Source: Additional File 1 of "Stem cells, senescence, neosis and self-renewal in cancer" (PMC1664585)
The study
The authors discuss senescence as a barrier to tumour growth. They draw on computerized video time-lapse of single cells in culture, made to follow how transformed foci form after exposure to carcinogens.

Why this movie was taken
C3H10T1/2 mouse cells were irradiated (X-rays, according to the paper's table), and this culture was filmed on day 14 after irradiation. Such treatment produces large, senescent-like multinucleate and/or polyploid giant cells (MN/PG). The caption calls the filmed giant cell tetraploid. It is a single greyscale transmitted-light view, apparently phase contrast (not stated), with no fluorescent marker mentioned. Images were recorded every 10 min, and the movie plays at 15 frames/s. The clock printed at top left runs from 3 May 2000, 12:54, to 4 May, about 09:27 (last time partly illegible), so about 20.5 h. No scale is given. The green strip at the right edge is not explained.

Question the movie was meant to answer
What happens over time to a giant cell, its nuclei and its cytoplasm, two weeks after irradiation?

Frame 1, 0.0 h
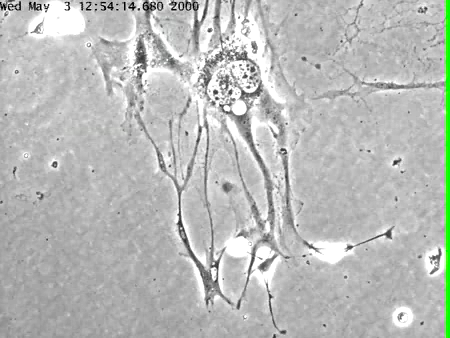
The giant cell is a C3H10T1/2 mouse fibroblast, two weeks past irradiation. These cells normally spread thin, divide by mitosis and stop at confluence. Radiation damage can uncouple DNA replication from division: in other irradiated cells, p53/p21 signalling, failed mitosis or failed cytokinesis leaves a large polyploid cell that stays metabolically active but stops proliferating. The film asks whether such a cell stays arrested, dies, or reorganises its nuclei and cytoplasm to yield new cells.

At present the cell appears to be in interphase. Two large nuclear profiles press together, each with a smooth outline and several dense bodies, probably nucleoli; one has a smaller lobe. They may be separate nuclei, as after failed cytokinesis, or lobes of one nucleus, and phase contrast cannot measure the tetraploidy given in the caption. Granular cytoplasm, probably rich in mitochondria, lysosomes and other vesicles, surrounds them, as is common in senescent-like cells. Two clear, bright spheres beside the nuclei are probably vacuoles, though small nuclear bodies or rounded fragments remain possible. Long, thin processes run from this region and still anchor the cell, although some may belong to overlapping neighbours. Small, highly refractile cells sit at the ends of these processes, and the right-hand strand curves into one spindle-shaped cell. They may be offspring, neighbours using the strands as a track, or cells rounding to divide or die; one frame cannot tell.

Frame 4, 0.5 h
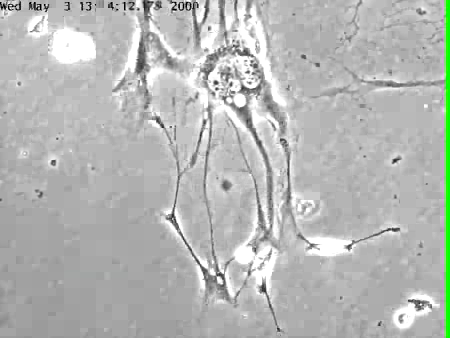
The giant cell stays in interphase while the thin processes around it are remodelled. Its two nuclear profiles keep their smooth outlines and dense bodies, with no sign of chromosome condensation, fragmentation or budding. The two clear spheres also hold their size and place beside the nuclei, which fits stable vacuoles but does not exclude small nuclear bodies. The fading of cytoplasmic granules may be video compression, so I would not read it as organelle loss.

The periphery is faster. The neighbour on the left draws a broad lamella in to a narrow spike. Along the branched strand below it, a swelling holds still at first, then moves toward that neighbour, and a lower stretch thins and kinks at a small foot. This probably reflects cytoplasm moving through the processes as actomyosin tension and adhesion sites shift; I cannot assign every strand to the giant cell. The refractile cells below remain bright, and none visibly divides.

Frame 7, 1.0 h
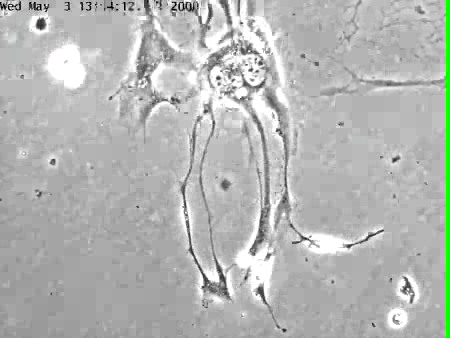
The giant cell remains in interphase while a mechanical link at its edge gives way. By 0.7 h the strand joining its branched process to the left neighbour has parted, leaving a short stump on the branch and a dark tip on the neighbour. The process still bends outward at its foot, so that adhesion was holding it; by 0.8 h the foot has let go and the process has swung inward to a straighter path, then changes little. This order fits a fibre under tension, probably actomyosin-driven, losing its attachments one by one. The neighbour spreads again along a smooth, concave edge.

Both nuclear profiles keep distinct borders and dense bodies, and the right one looks rounder and more clearly set apart, perhaps through shifting position or focus. The smaller clear sphere is lost from view by 0.8 h and the larger looks smaller by 1.0 h, so my earlier "stable vacuoles" was too strong; emptying, fusion or movement out of focus could explain this.

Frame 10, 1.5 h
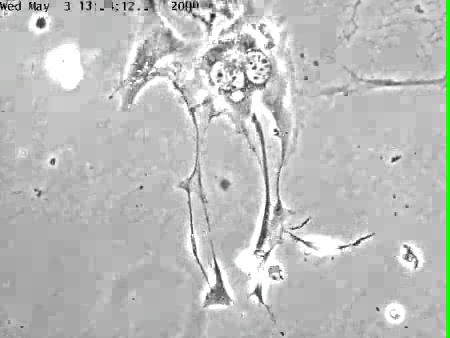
The giant cell's surroundings now rebuild contacts as well as losing them, while its nuclei stay in interphase. The two arms of the branched process, which met just below the cell body, separate by 1.3 h: the outer arm becomes continuous with the left neighbour's edge, and the inner arm's upper part fades to a short stub on the giant cell. The outer arm also puts out a small triangular foot at its old kink from 1.2 h, probably a new adhesion. As the neighbour's concave border draws upward, the gap between the two cells closes by 1.5 h, consistent with contraction combined with spreading. On the other side, the refractile spindle cell's process, still in line with the right-hand strand at 1.0 h, is by 1.3 h a distinct tip beside it; whether they had shared cytoplasm or only touched is unclear.

The thick strand beneath the nuclei now ends in a tapered tip. It may have detached from the giant cell, or it may be a separate spindle-shaped cell, so its role as an anchor is doubtful. The left nucleus's small lobe loses its own outline by 1.5 h, though its dense body stays, so it has probably merged with or turned against the main body rather than budded off. The remaining bright sphere favours a vacuole that did not simply empty.

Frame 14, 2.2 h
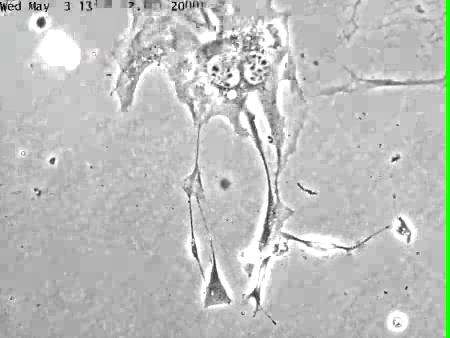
The giant cell stays in interphase and switches from losing contacts to spreading. By 1.7 h a thin lamella bridges the stub and the outer arm, merging the giant cell's margin with the neighbour's edge; whether they are joined or only overlap is unclear. By 2.2 h the sheet has filled in, with smooth concave arcs between its anchored corners. This fits actin-driven protrusion, with contractile bundles pulling the free edge taut. The fine fibre beside the thick strand is no longer distinct as this margin broadens, and a lamella also widens along the opposite flank. At the forked process, the foot seen at 1.5 h grows into a small web between its branches, supporting a new adhesion.

Both nuclei remain smooth and pressed together, with no mitotic condensation or budding. Their dense bodies are clearer, perhaps through focus; in mouse cells some may be heterochromatin chromocentres rather than nucleoli. The bright vacuole persists. Lower down, the refractile spindle-shaped cell keeps both its processes, and the left one still touches the base of the thick strand, so this small cell remains in contact with the giant cell's supports.

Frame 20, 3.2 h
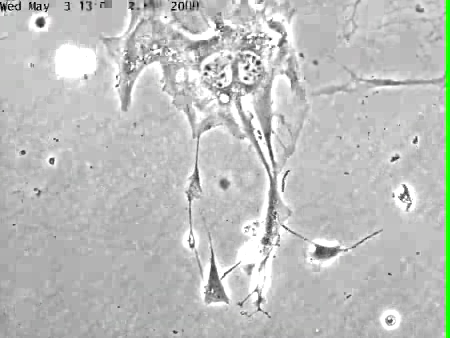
The giant cell stays in interphase but shifts its contents: both nuclei and the bright vacuole drift together toward the left neighbour, probably carried as the cytoskeleton and surrounding cytoplasm are pulled. A strip of cytoplasm now shows between the nuclei, favouring two separate nuclei over lobes of one, though a link out of focus remains possible. Neither condenses or buds.

The thick strand straightens from a bow and converges with its neighbour into a taut Y, as expected under rising tension. On the forked process, the web narrows and the inner branch fades, so that adhesion is probably weakening.

The smaller cells change faster. The bright rounded cell below puts out a ruffled protrusion at 2.3 h; this reaches the triangular body at the forked process's lower end, probably another small cell, by 2.7 h, then thins to a thread by 3.2 h, so the cell is alive and probing. The refractile spindle cell gathers its body into a compact mass by 2.5 h but keeps both processes, suggesting contraction rather than full mitotic rounding. Its left process still touches the strand, now as a single thin link.

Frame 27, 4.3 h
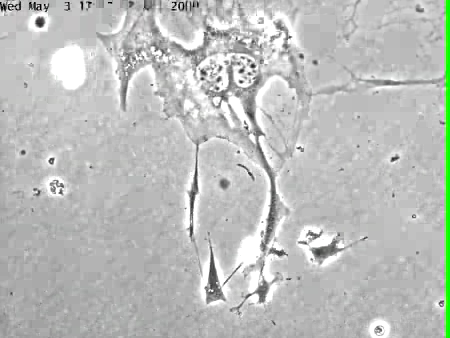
The giant cell stays in interphase and spreads further while its supporting strands zip together. Its sheet pushes out along the side facing the left neighbour and down to the thick strand, probably by actin-driven protrusion. The two arms of the Y now merge closer to the nuclei by 4.3 h. The right arm swings inward, enlarging the clear opening beside it, as lateral tension and cell-to-cell adhesion would do.

Both nuclei keep their dense bodies and shift slightly left without condensing or budding. From 4.1 h their upper borders meet above the cytoplasmic strip, so my case for separate nuclei is weaker: overlap or a bridge could explain this. The vacuole appears smaller by 4.3 h, perhaps by losing fluid or leaving focus.

The small foot on the forked process slims into a spindle, probably releasing its adhesion, while cytoplasm gathers into a compact body at the thick strand's lower end. By 4.1 h the small spindle cell loses the leftward process that had reached the strand, ending its last visible contact with the giant cell's supports. This could be simple detachment or the final parting of an offspring; the frames do not decide. A fragment reaches this cell, but may simply have drifted there.

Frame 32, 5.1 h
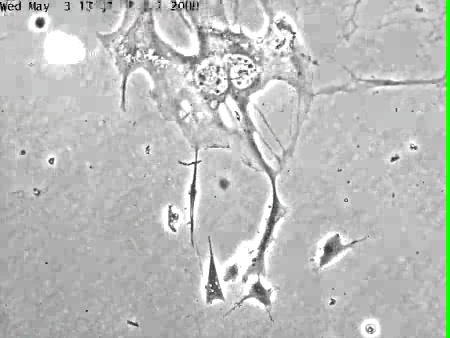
The giant cell stays in interphase and keeps extending its sheet. The concave margin strung between the forked process and thick strand flattens outward, as actin-driven protrusion would do against edge tension. The strand meanwhile straightens above the Y, and a clear slit opens beside its right-hand fibre, so these arms are not zipping together throughout as I described.

The nuclei close up again. By 5.1 h the cytoplasmic strip has narrowed to a sharp line where the right nucleus presses on the left, so its width probably reflected shifting position rather than nuclear separation. Neither condenses or buds, and a small vacuole persists below them.

The thick strand's lower end probes sideways: a protrusion lengthens until 4.6 h, thins to a thread, then is gone by 5.0 h, suggesting failed adhesion. The compact body there now looks more distinct and may be a separate cell. The bright rounded cell withdraws its process from the triangular body at the forked process's lower end. The fragment crosses both strands unhindered, so it was drifting.

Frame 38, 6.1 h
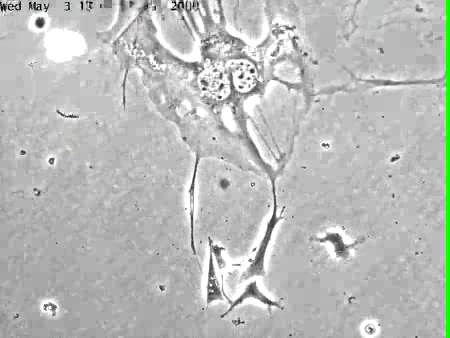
The giant cell stays in interphase while its sheet spreads down to the Y junction and its nuclei part again. The concave margin fills in steadily from 5.5 h, consistent with continued actin-driven protrusion. Above the nuclei, however, clear slits open between narrowing strands, and another opening appears to their right by 6.0 h, so the cell is probably redistributing its area as well as growing outward. The dark strip between the nuclei is broad again and the right nucleus looks slightly indented, which again favours two bodies that are pushed about. Neither condenses or buds.

Below the Y, the thick strand draws down to a thin neck while its lower part becomes a smooth spindle. This favours a separate, still tethered cell, probably pulling away. A fine thread from it to a small cell is clear by 5.8 h and only a scrap by 6.1 h, as that cell stretches along its triangular neighbour. The refractile cell at right becomes bipolar, suggesting repolarisation rather than division.

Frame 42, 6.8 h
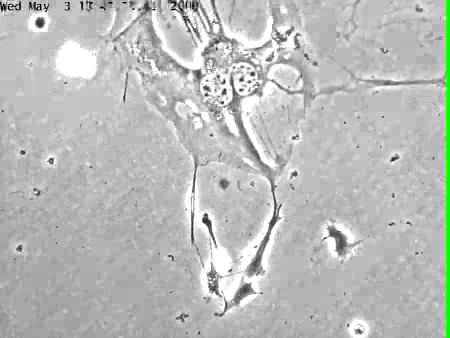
The giant cell stays in interphase and largely holds its area, while the small cells below it contract and repolarise. Its two nuclei shift slightly downward and press closer, narrowing the strip between them. Each keeps a smooth border and discrete dense bodies, so neither is entering mitosis or budding. The sheet's free edge barely advances and only its corner at the forked process roughens by 6.8 h, so the earlier spreading has slowed, perhaps with protrusion balanced by edge tension.

The small bright cell extends a dark, knob-tipped process steadily upward as its body becomes more rounded and refractile, probably actin-driven probing. Its triangular neighbour keeps its shape to 6.5 h, then abruptly shrinks to a compact, granular body, still joined by fine threads to the forked process and spindle cell. This suggests lost adhesion and contraction; early death is possible. The three-armed cell below also draws in an arm.

The spindle cell's neck holds, so separation remains unproven. The refractile cell at right loses one process, weakening my repolarisation reading.

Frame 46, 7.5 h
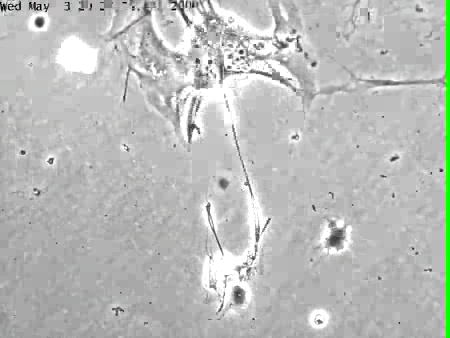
The giant cell abruptly loses its hold on the dish and contracts: the sheet it built over hours collapses toward the nuclei between 7.3 and 7.5 h. Its anchors weaken first. The forked process swells at 7.0 h and frays to a stub by 7.1 h, clear openings in the sheet beside the nuclei widen, and by 7.3 h the Y junction shifts. This order suggests that actomyosin tension overcame the failing adhesions, and that the last ones then gave way together. Folded fibres remain on one flank, a taut crescent on the other, and the thick strand is now a long thread still tied to the spindle cell, so that link was mechanical.

The nuclei are drawn upward. The right one keeps its dense bodies, but compression obscures the left one's border, so mitotic rounding and early death both remain open. The three-armed cell and the isolated cell at right also round up; a shared stress or culture disturbance is possible.

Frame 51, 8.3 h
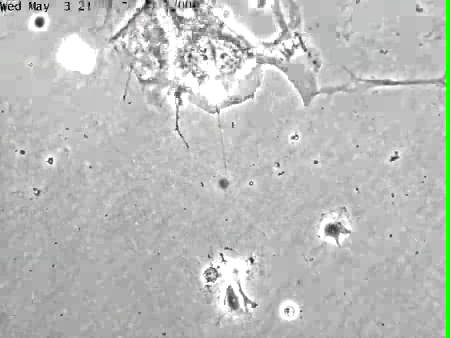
The giant cell recovers from its collapse and begins to respread as its tail recoils. A new ruffled lamella appears below the nuclei by 7.6 h and broadens through 8.3 h, as actin-driven protrusion would do once tension on the old sheet is lost. Dense bodies are visible on both sides of the dark line between the nuclei, arguing against mitotic rounding and making early death less likely.

The long thread lets go of the small cells by 7.8 h. Its refractile swelling travels up it and merges with the new lamella by 8.1 h, leaving a fine retraction fibre. I had favoured a separate spindle cell pulling away; a retracting tail of the giant cell now fits better, though a small cell drawn inward remains possible.

The left neighbour gathers into a granular mass, with a bright cleft beside the giant cell. Below, the knob-tipped process vanishes by 8.1 h as one bright cell turns dull and granular, perhaps dying. The cell at right re-extends short processes, so its rounding was not simply death.

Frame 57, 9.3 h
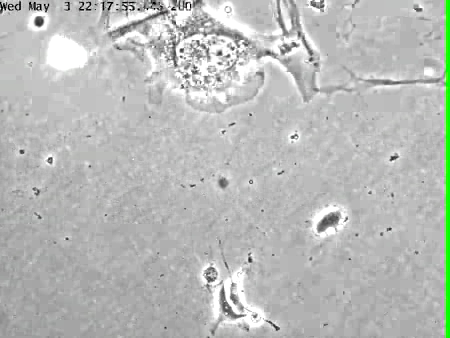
The giant cell completes its recovery by flattening out again, and its organelles spread into the rebuilt lamella. The thick, refractile mass below the nuclei thins from 8.6 h and becomes a field of granules and small clear vesicles, probably lysosomes and vacuoles carried out as the cell body relaxes. The lamella's ragged edge smooths into a broad arc by 8.8 h and then barely advances. Its last fine retraction fibre is lost by 8.5 h, and the dark process at its left flank shortens until it disappears by 8.8 h, so the old attachments are being cleared.

Dense bodies remain distinct in both nuclei, with no condensation, which makes death or mitosis at the collapse unlikely. By 9.3 h granules obscure the left nucleus and the dividing line, so this is not evidence of fusion.

The left neighbour's granular mass thins and the bright cleft fades, probably restoring close contact. Below, the small spindle cell re-extends processes up and down; the isolated cell elongates, then compacts again, so its adhesion remains unstable.

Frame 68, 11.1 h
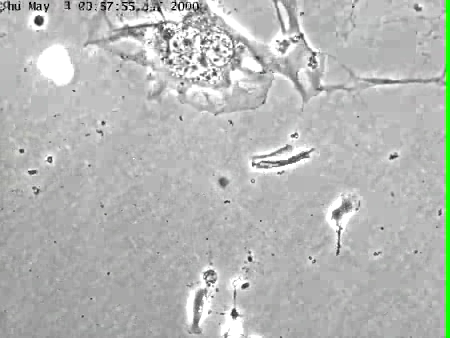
The giant cell stays in interphase as it reorganises its flattened body and regains side contacts. Its two rounded nuclear profiles, dense bodies intact, become distinct again by 10.8 h and remain so at 11.1 h, which supports granules having hidden them rather than fusion. Neither condenses or buds. The left flank draws out a tapered process by 10.3 h, probably by protrusion along new adhesions. A bright pocket opens beside the right nucleus by 10.8 h, either a gap as cytoplasm is pulled apart or a large vacuole. The lamella's smooth arc becomes angular and bright-creased as it nears the right neighbour, suggesting renewed tension between adhesion points.

Below, the paired small cells separate; the left one roughens at 10.8 h, then becomes a smooth spindle, so that was not death. The dull granular body beside them stays put, consistent with a dead cell. The isolated cell swaps its sideways process for a long downward one, supporting unstable polarity. The folded object near it drifts in from outside and is not a product of the giant cell.

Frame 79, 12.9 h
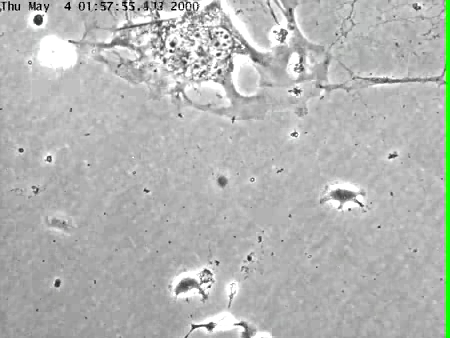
The giant cell stays in interphase and rebuilds a broad side contact with its right neighbour while its sheet opens internally. Its lamella advances along that flank, and the notch between the cells becomes shallower until a nearly continuous margin fills it by 12.9 h. This fits actin-driven protrusion with new adhesion, though overlap and true junctions look alike here.

Beside the right nucleus, a rounded opening forms by 11.8 h and a strand separates it from a slit above. By 12.6 h that strand no longer divides them. The opening's interior resembles bare dish, favouring a gap pulled through thin cytoplasm over the vacuole I had allowed. A similar clear area below the nuclei persists, while the opening in the neighbour narrows.

Dense bodies remain in the nuclear region without condensation or budding, although granules again blur the left nucleus.

The isolated cell thins its downward process to a thread by 11.5 h and withdraws most of it by 11.8 h, then spreads sideways from 11.9 h. The small spindle cell contracts into a crescent against the dull granular body.

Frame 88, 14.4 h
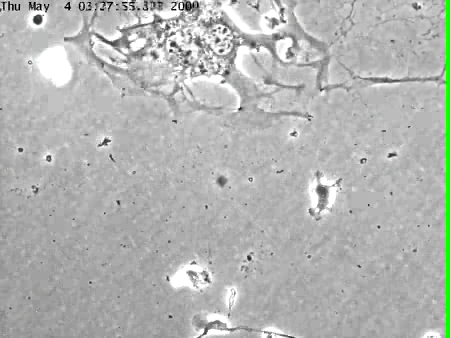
The giant cell stays in interphase but loses much of the sheet it had rebuilt toward its right neighbour, so that contact was short-lived. A second opening forms beside the rounded one by 13.9 h, and by 14.3 h the thin cytoplasm between the cells has drawn into dark strands. One strand now stops short of the neighbour's upright process, and the lower margin has become a fibre with a knobbed tip. The opening below the nuclei also lengthens. This fits actomyosin tension pulling thin lamella into cables between surviving adhesions. Slits sharpen on the left flank too, so thinning is widespread, but unlike at 7.5 h the cell body does not collapse.

The right nucleus keeps a crisp, round border and dense bodies; granules still veil the left. Neither visibly condenses or buds.

Below, the small spindle cell is probably dividing. It rounds into a smooth, bright ball by 13.6 h, stays round until about 14.0 h, then lengthens to twice as long as wide by 14.3 h, as mitotic rounding and anaphase elongation would do; by 14.4 h a dark body shows at one end. Chromosomes are not visible and two separate daughters cannot yet be told apart. The isolated cell tilts, compacts by 14.3 h, then re-extends upright.

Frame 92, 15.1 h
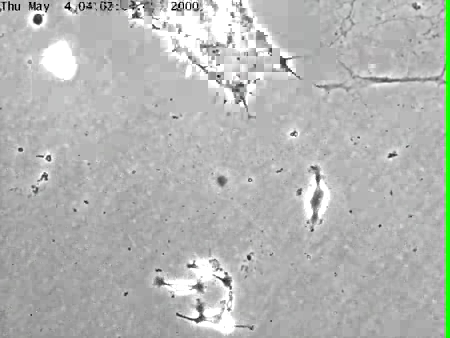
The giant cell loses its grip a second time, more completely than at 7.5 h. Until 14.8 h it lies flat, the openings in its sheet widening and the right nucleus crisp with dense bodies. By 14.9 h, one recorded frame later, the sheet and cables have gone and a smooth, refractile mass sits at the edge of view. The right neighbour's upright process also disappears, leaving its sideways strand with a free tip, while a small bright fragment remains below the mass. This speed suggests stored actomyosin tension tearing away the last adhesions. The small cells stay attached, so a general disturbance of the dish is unlikely.

By 15.1 h the mass is larger and spiky, with dark, foot-like processes reaching down. This could be respreading, blebbing death or partial division. The nuclei are hidden, partly by compression; the right one showed no condensation before the collapse, so mitotic rounding is unproven, but the veiled left one leaves it open.

Below, the small cell that rounded at 13.6 h completes its division: by 14.8-14.9 h two bodies lie apart, each with its own dark-tipped processes, one against the dull granular body. By 15.1 h these and a neighbour lengthen and their processes meet in a ring, while the isolated cell becomes bipolar.

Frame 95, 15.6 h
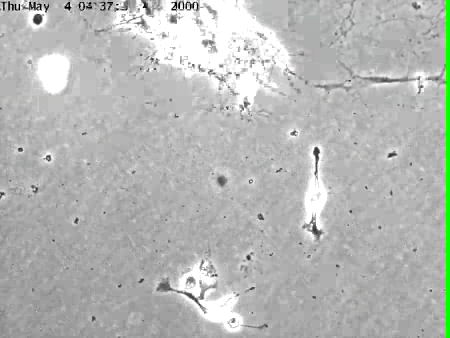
The giant cell re-anchors after its second collapse, and respreading now looks likelier than blebbing death, though its body stays thick and refractile. By 15.3 h its edge spreads sideways, sending a thin process out on the left, while the pointed feet of 15.1 h give way to a broader margin fringed with fine fibres. These fibres hold their places through 15.6 h, as filopodia or retraction fibres attached to the dish would. Most of the broadening comes first; later change is mainly at the lower lobe, which gains small branched tips. Actin-driven protrusion is probably rebuilding adhesions, as after 7.5 h. The nuclei stay hidden, so mitosis or partial division cannot be judged.

Below, the ring of small cells opens by 15.3 h as its right arc withdraws, so those contacts were transient. By 15.6 h one cell has a broad foot and long process, beside small rounded bodies, one dark-centred, that are probably the new daughters drawn together again, although debris could look similar. The isolated cell shortens, then lengthens at both ends into a knob-tipped bipolar form.

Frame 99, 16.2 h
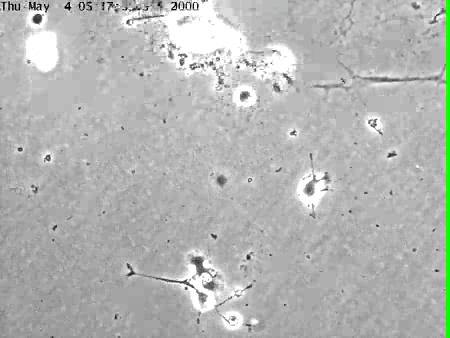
The giant cell stops respreading and draws back, leaving behind a discrete round body. Its lower lobe, still fringed by adhesive fibres at 15.8 h, compacts by 15.9 h as the cytoplasm around it withdraws. By 16.1 h no visible link remains, and the body stays put with a dark centre and bright halo. The parent's continued retraction probably stretched and cut the neck while fibres held the lobe to the dish. The body may be a bud containing a nucleus and hence a small cell, but an anucleate cytoplasmic fragment or apoptotic body looks similar; its later behaviour must decide.

The remaining mass gathers into a thick main part and a rounded side lobe, with a ragged, dark-speckled margin between. My preference for respreading over blebbing death is therefore weaker. Nuclei remain hidden.

The isolated cell withdraws its knob-tipped process and rounds by 15.9 h, then regrows thin ones. One small cell steadily lengthens its leftward process as the cluster compacts.

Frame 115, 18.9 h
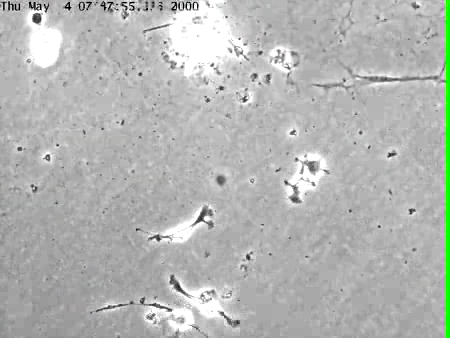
The giant cell is now probably dying and breaking up, while a second small cell nearby appears to divide. By 16.4 h, within one recorded interval, the body left behind at 16.2 h loses its bright halo and turns dull and granular, as a lysing fragment would; the side lobe becomes a separate, speckled remnant by 16.7 h. Both then stay in place without spreading. The main mass compacts into a bright, granular heap among scattered debris. This favours blebbing death, perhaps apoptosis with secondary lysis, or death after a failed mitosis; my readings of respreading, and of the shed body as a possible viable small cell, now look wrong. Hidden nuclei leave the death pathway, and any surviving part, unresolved.

The isolated cell draws in its processes from 17.4 h, becomes a smooth, bright ball by 17.8 h and stays round to 18.1 h; it broadens by 18.3 h, and by 18.9 h forms two unequal, dark-centred bodies joined by thin strands. This order fits mitotic rounding and cytokinesis, though chromosomes are not visible.

Below, one small cell leaves the cluster and elongates, so it is motile; granular bodies left among the others are probably dead cells or fragments.

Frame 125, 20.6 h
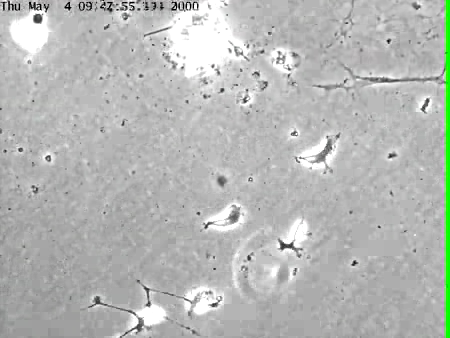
The isolated small cell completes its division while the giant cell's remains stay inert. Its two halves spread in opposite directions by 19.2 h and pull apart, joined at 19.7 h by a thin bridge. By 20.1 h the link has gone, and by 20.6 h the daughters lie well separated, each extending its own processes. This strongly supports mitosis followed by abscission, with the daughters' opposing traction probably helping to break the bridge.

The giant cell's granular heap and shed bodies neither spread nor release a visible cell, supporting death. The dividing cell is the spindle cell whose process ran in line with one of the giant cell's strands at the start and lost contact by 4.1 h. Its body was already outside the giant cell then, so this movie does not show it budding off, though it could be an offspring formed earlier.

The migrating small cell leads with a broad front, trails a long tail and retracts it after 20.1 h, consistent with actin-driven protrusion and rear contraction. The lower cluster keeps rebuilding branched processes, losing a rightward one after 20.2 h.

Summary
The giant cell behaved as a living, non-dividing interphase cell that held itself flat by balancing actin-driven spreading and adhesion against contraction; that mechanism is inferred. Its two nuclear profiles kept smooth borders and dense bodies while they were visible, shifting with the cytoplasm (0–7 h). Strands parted from 0.7 h, then the sheet spread from 1.7 to 6.1 h. It collapsed at 7.3–7.5 h, respread by 9.3 h, and regained side contacts by 12.9 h. Openings then multiplied, thin cytoplasm drew into cables (13.9–14.8 h), and the cell rounded up between two recorded frames (14.8–14.9 h). Partial re-anchoring failed, a round body was left behind at 16.1 h and lost its halo by 16.4 h, and the remains became an inert granular heap with debris by 18.9 h, so the cell probably died. Nearby small cells stayed motile, and two divided. One rounded at 13.6 h and had separated into two bodies by 14.9 h. The other was round at 17.8–18.1 h, its daughters well separated by 20.6 h.

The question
The movie answers this partly. The cytoplasm's course is fairly clear: cycles of spreading and retraction, one recovery, then terminal collapse and fragmentation (3.2, 7.5, 14.4 and 20.6 h). The nuclei can be followed only until about 14.8 h; to that point I saw no mitosis, fusion of the two main profiles or budding, though a small lobe of the left one lost its own outline by 1.5 h and granules later often veiled it. Afterwards the thick mass hides them, so their fate, the contents of the shed body and the manner of death are unknown. Death after a failed mitosis is possible: p53-mutant mouse embryo fibroblasts undergo mitotic catastrophe after irradiation (PMC1479380). No viable cell visibly arose from the giant cell. One of the small cells that divided was linked by a process to the giant cell's strand at the start and lost that contact by 4.1 h; earlier budding cannot be excluded, nor can ploidy be measured.

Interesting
1. The sheet perforated and formed cables for about an hour before the final collapse, and the first collapse also followed widening openings. Adhesion failure might therefore precede, and even trigger, death (anoikis). The sequence is well supported, the cause uncertain. Traction-force imaging with paxillin and caspase reporters, with and without blebbistatin, would test it.

2. The adjoining left and right "neighbours" disappeared with the giant cell, whereas the small cells below stayed attached. They may have been junction-coupled, or parts of one very large cell. The shared loss is fairly clear, its basis is not. A membrane label, a dye-transfer test and cadherin staining would distinguish these.

3. Two small cells divided two weeks after irradiation, beside the dying giant cell. In irradiated tumour cells most giant cells die, but some yield small proliferating cells by budding or division (PMC8334289). These two could be such offspring, surviving fibroblasts, or cells responding to released factors. I am confident of the divisions, especially the later one, but not of the origin. Filming from irradiation with H2B-GFP and lineage barcodes would trace origin; conditioned medium would test signalling.

